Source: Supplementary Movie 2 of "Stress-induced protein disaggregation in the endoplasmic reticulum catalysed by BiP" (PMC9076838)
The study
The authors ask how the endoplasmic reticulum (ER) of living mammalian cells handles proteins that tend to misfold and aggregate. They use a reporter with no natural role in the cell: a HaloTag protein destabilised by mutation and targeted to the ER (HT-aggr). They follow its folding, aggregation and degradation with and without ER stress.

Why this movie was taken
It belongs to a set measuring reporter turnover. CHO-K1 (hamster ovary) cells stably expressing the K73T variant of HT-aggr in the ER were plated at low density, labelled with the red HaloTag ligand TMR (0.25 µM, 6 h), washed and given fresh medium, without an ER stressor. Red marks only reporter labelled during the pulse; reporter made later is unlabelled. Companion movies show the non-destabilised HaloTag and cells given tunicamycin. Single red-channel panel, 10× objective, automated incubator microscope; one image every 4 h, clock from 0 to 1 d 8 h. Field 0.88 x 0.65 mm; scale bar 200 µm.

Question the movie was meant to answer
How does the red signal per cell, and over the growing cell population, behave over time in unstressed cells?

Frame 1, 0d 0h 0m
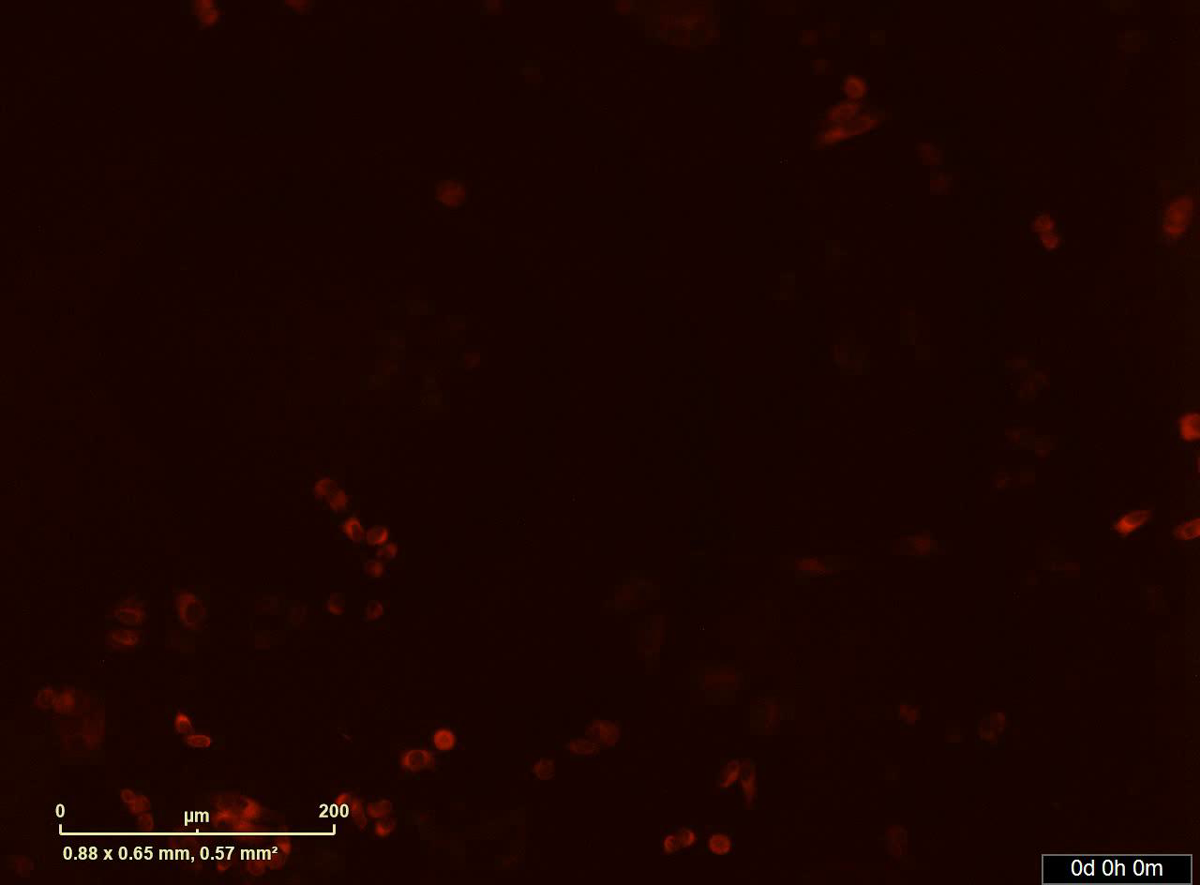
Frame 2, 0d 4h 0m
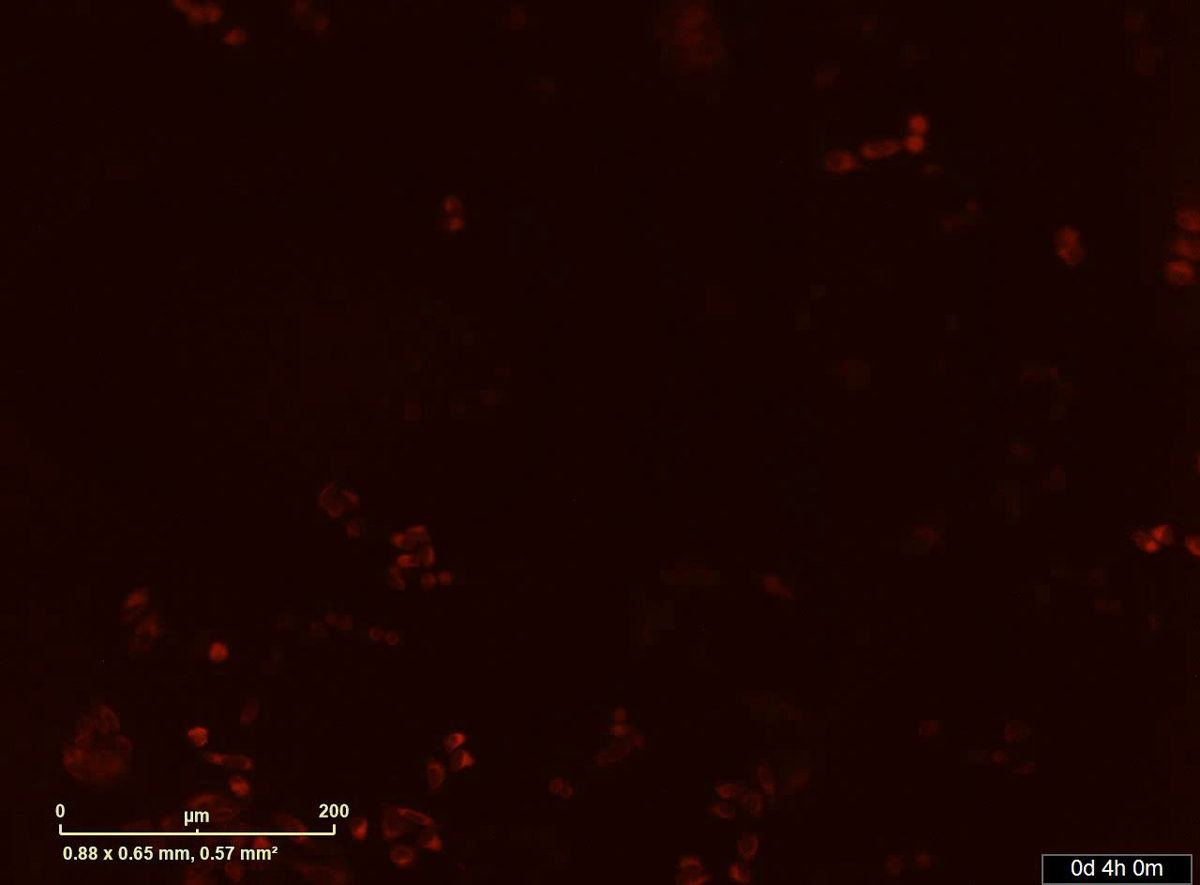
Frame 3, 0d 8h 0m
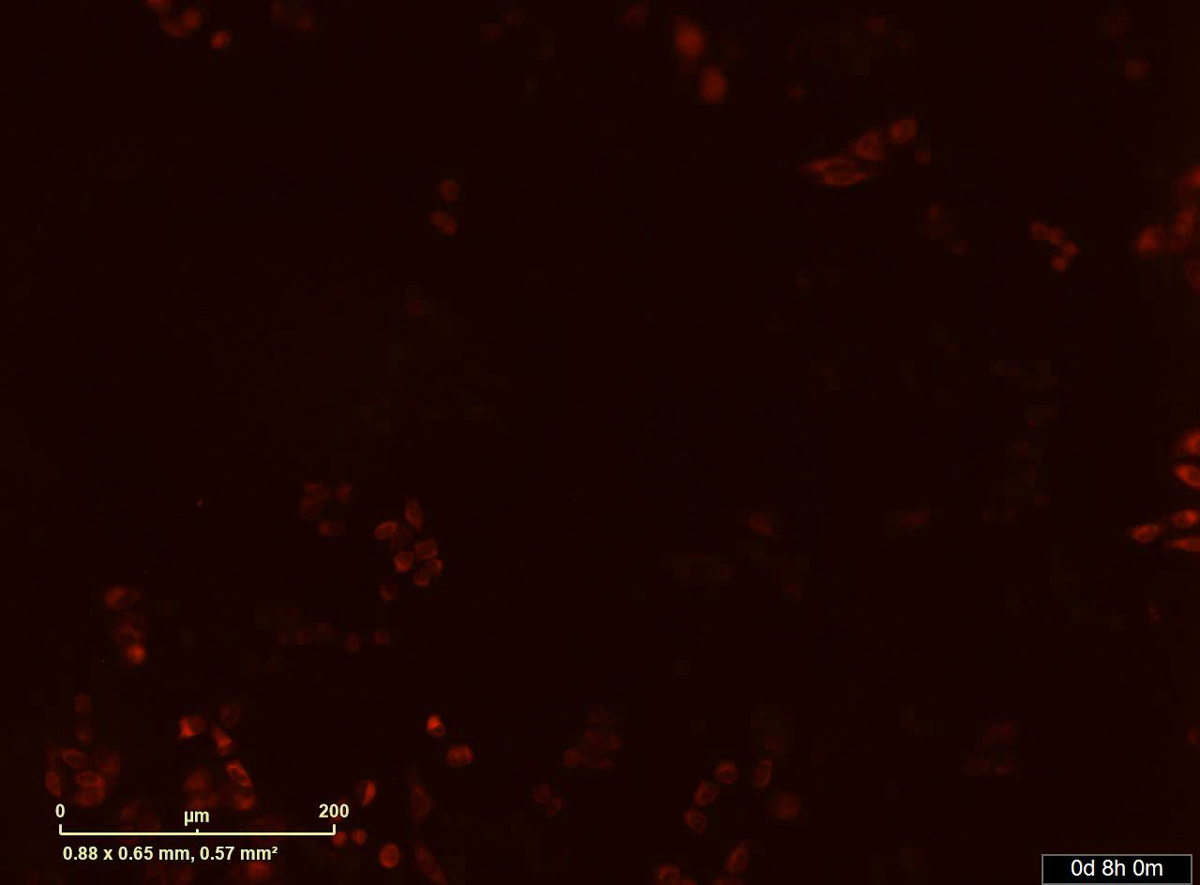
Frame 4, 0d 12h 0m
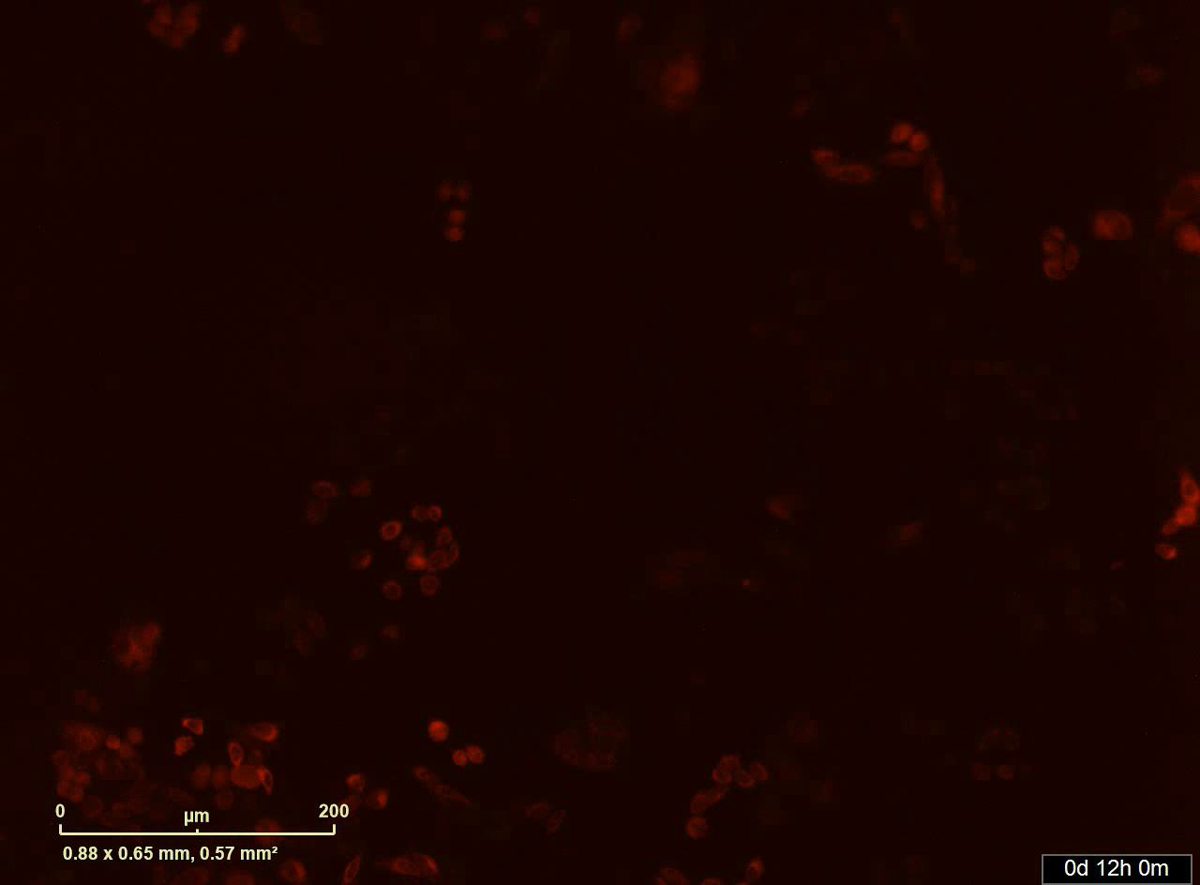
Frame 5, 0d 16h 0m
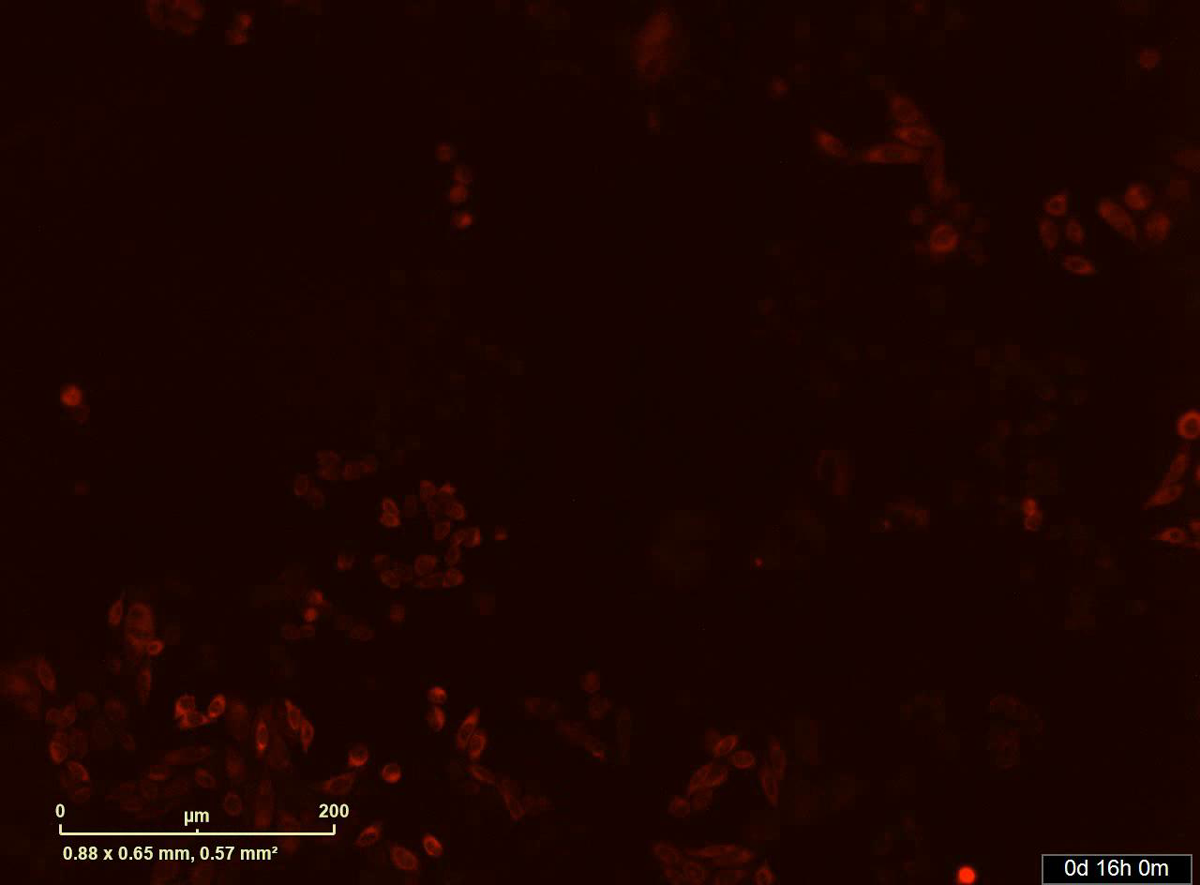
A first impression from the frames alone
Summed TMR of one isolated lineage rises as it divides, so the label does not behave as a closed cohort. Seen: one labelled body becomes about eight cells by 24 h, each clearly labelled. The earlier notes estimate summed signal at about 1.8 times the start at 12 h and about 3.7 times at 24 h. Established: a covalently tagged, washed-out cohort can be shared or degraded but cannot increase. Inference: residual ligand probably keeps tagging newly folded reporter. Alternatives are slow folding of a reservoir that binds intracellular free ligand late, non-linear display, or focus. The late-folding option would be the most interesting for a destabilised ER client, because label gain would then report post-pulse folding competence.

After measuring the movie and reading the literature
Washed-out protein label keeps rising as cells divide
After the red dye was washed away, the summed red signal rose in all five unstressed cell families measured (about 3.4-fold in a day in the one reported), so the movie does not simply follow a fixed batch of labelled protein that can only shrink; why it rises was not tested.

The tests that would settle the cause - raw intensities, a dark blocking ligand, cycloheximide - cannot be run on these files. What follows separates what is seen from what is inferred.

A protein tagged covalently in a pulse and then cut off from dye can be shared among daughters or destroyed, but its total cannot grow. In the reported K73T family it does. One body becomes about eight cells in 24 h and the summed red rises 1.66-1.8x by 12 h and 3.4-3.5x by 24 h. The first division halves the label per cell; later ones hardly lower it. One cell at 20 h may have come from outside, but the rise is clear before that.

I then measured other separate groups. All five unstressed groups rise: three K73T (1.7-1.9x at 12 h) and two WT. The WT pair disagree in size: one gains 6.45x in 28 h, the other 1.66x in 20 h with a single division. Raising display values to powers up to 4 does not remove the reported rise, and in the first WT lineage pixels also brighten as cells multiply. Under tunicamycin field totals are 0.99x and 1.20x at 24 h, but one of three groups rose 1.86x, so this control is imperfect, and growth is nearly stopped as well.

The paper plots only intensity over confluence and fits its fall as degradation. With its own 11.3 h doubling, dilution alone would leave about 0.23 at 24 h; the K73T point is about 0.55. Multiplied back, this implies totals of 2.4x (K73T) and 2.8x (WT) (read by eye, growth from a separate experiment). The rise is thus latent in published data, without comment in the passages I read. By inference, the 32 and 41 h half-lives are not clean degradation times, and the longer tunicamycin values may partly reflect lost dilution. This does not bear on the lifetime-based evidence for disaggregation (Fig. 3).

The likeliest cause, untested, is residual ligand tagging newly made reporter. It is a documented HaloTag problem (PMC7255903), and the Methods mention no blocker. The slowing after 24 h fits a depleting dye pool. Late folding of a destabilised client is disfavoured because WT rises too, but it is not excluded. Against simple relabelling, L172Q shows no implied gain; short survival, low expression or a detection threshold could explain that.

Verdict: a real rise in 5 of 5 unstressed groups, probably a known labelling confound; new is only the case and its bearing on these half-lives.

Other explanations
1. Non-linear display or compression (about 8% as whole cause). For: no raw data. Against: powers 1-4 of the background-subtracted signal leave the family at 3.2-3.6x at 24 h; in the WT left lineage mean pixel signal rises 24 to 47 while cells multiply; TmK73T cells in the same format total 0.9-1.0x.

2. Focus or attachment (about 7% as whole cause; may contribute). For: frame 1 is a round, blurred body, and the WT left cell had only just settled. Against: the threshold-free sum is flat from 0 to 4 h while sharpness improves, and the rise continues to 24 h.

3. An outside cell joins. Possible for one cell at 20 h in the reported family; cannot explain 1.66-1.8x at 12 h or 5 of 5 groups.

4. Autofluorescence (about 3%). Against: dim cells in the same frames add only a few grey levels, against about 25 for the family; L172Q falls to about 0.01. There is no unlabelled blank movie.

5. Late folding of a reservoir that then binds free ligand (about 5%). Against: WT, which is not destabilised, rises too, and L172Q shows no implied rise. It also needs free ligand. Not excluded.

6. TMR brightness change such as dequenching (about 5%). Not tested; unlikely to give 6x in a non-aggregating WT.

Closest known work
Nearest: PMC7255903 (passages opened), non-fluorescent HaloTag blocker. Same: says ligand can remain after several washes, and that trapped dye and incomplete labelling confound HaloTag pulse-chase and half-lives. What is left as new: direct totals in dividing lineages, for an ER reporter, in data from which published half-lives were fitted.

PMC4184786 (passages opened): TMR HaloTag pulse-chase of ER clients; uses a second or non-labelled ligand in the chase and a cycloheximide saturation control. No rising total in the passages read.

PMC12221288 (one passage opened): HaloTag pulse-chase in worms; nothing on relabelling in it.

PMC5613076 (abstract only): non-fluorescent ligand to tell old signal from newly labelled protein.

PMC8306977 (abstract opening only): SNAP-tag lifetimes.

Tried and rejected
- Saturation, background drift, threshold effect: rejected.
- Display power 1-4: does not remove the rise.
- "WT gains more than K73T" as an argument: dropped after a second WT lineage gave only 1.66x at 20 h.
- Tunicamycin as a clean negative control: not accepted; it stops growth, may lower synthesis, and 1 of 3 groups rose 1.86x (debris at 4 h masked).
- Whole-field rise alone as proof: not accepted, cells cross the edges; separate groups were used.
- Frames 7-8 of the second WT lineage: not used, cell identity unclear.
- Movie 1 not opened: FLIM, different experiment.

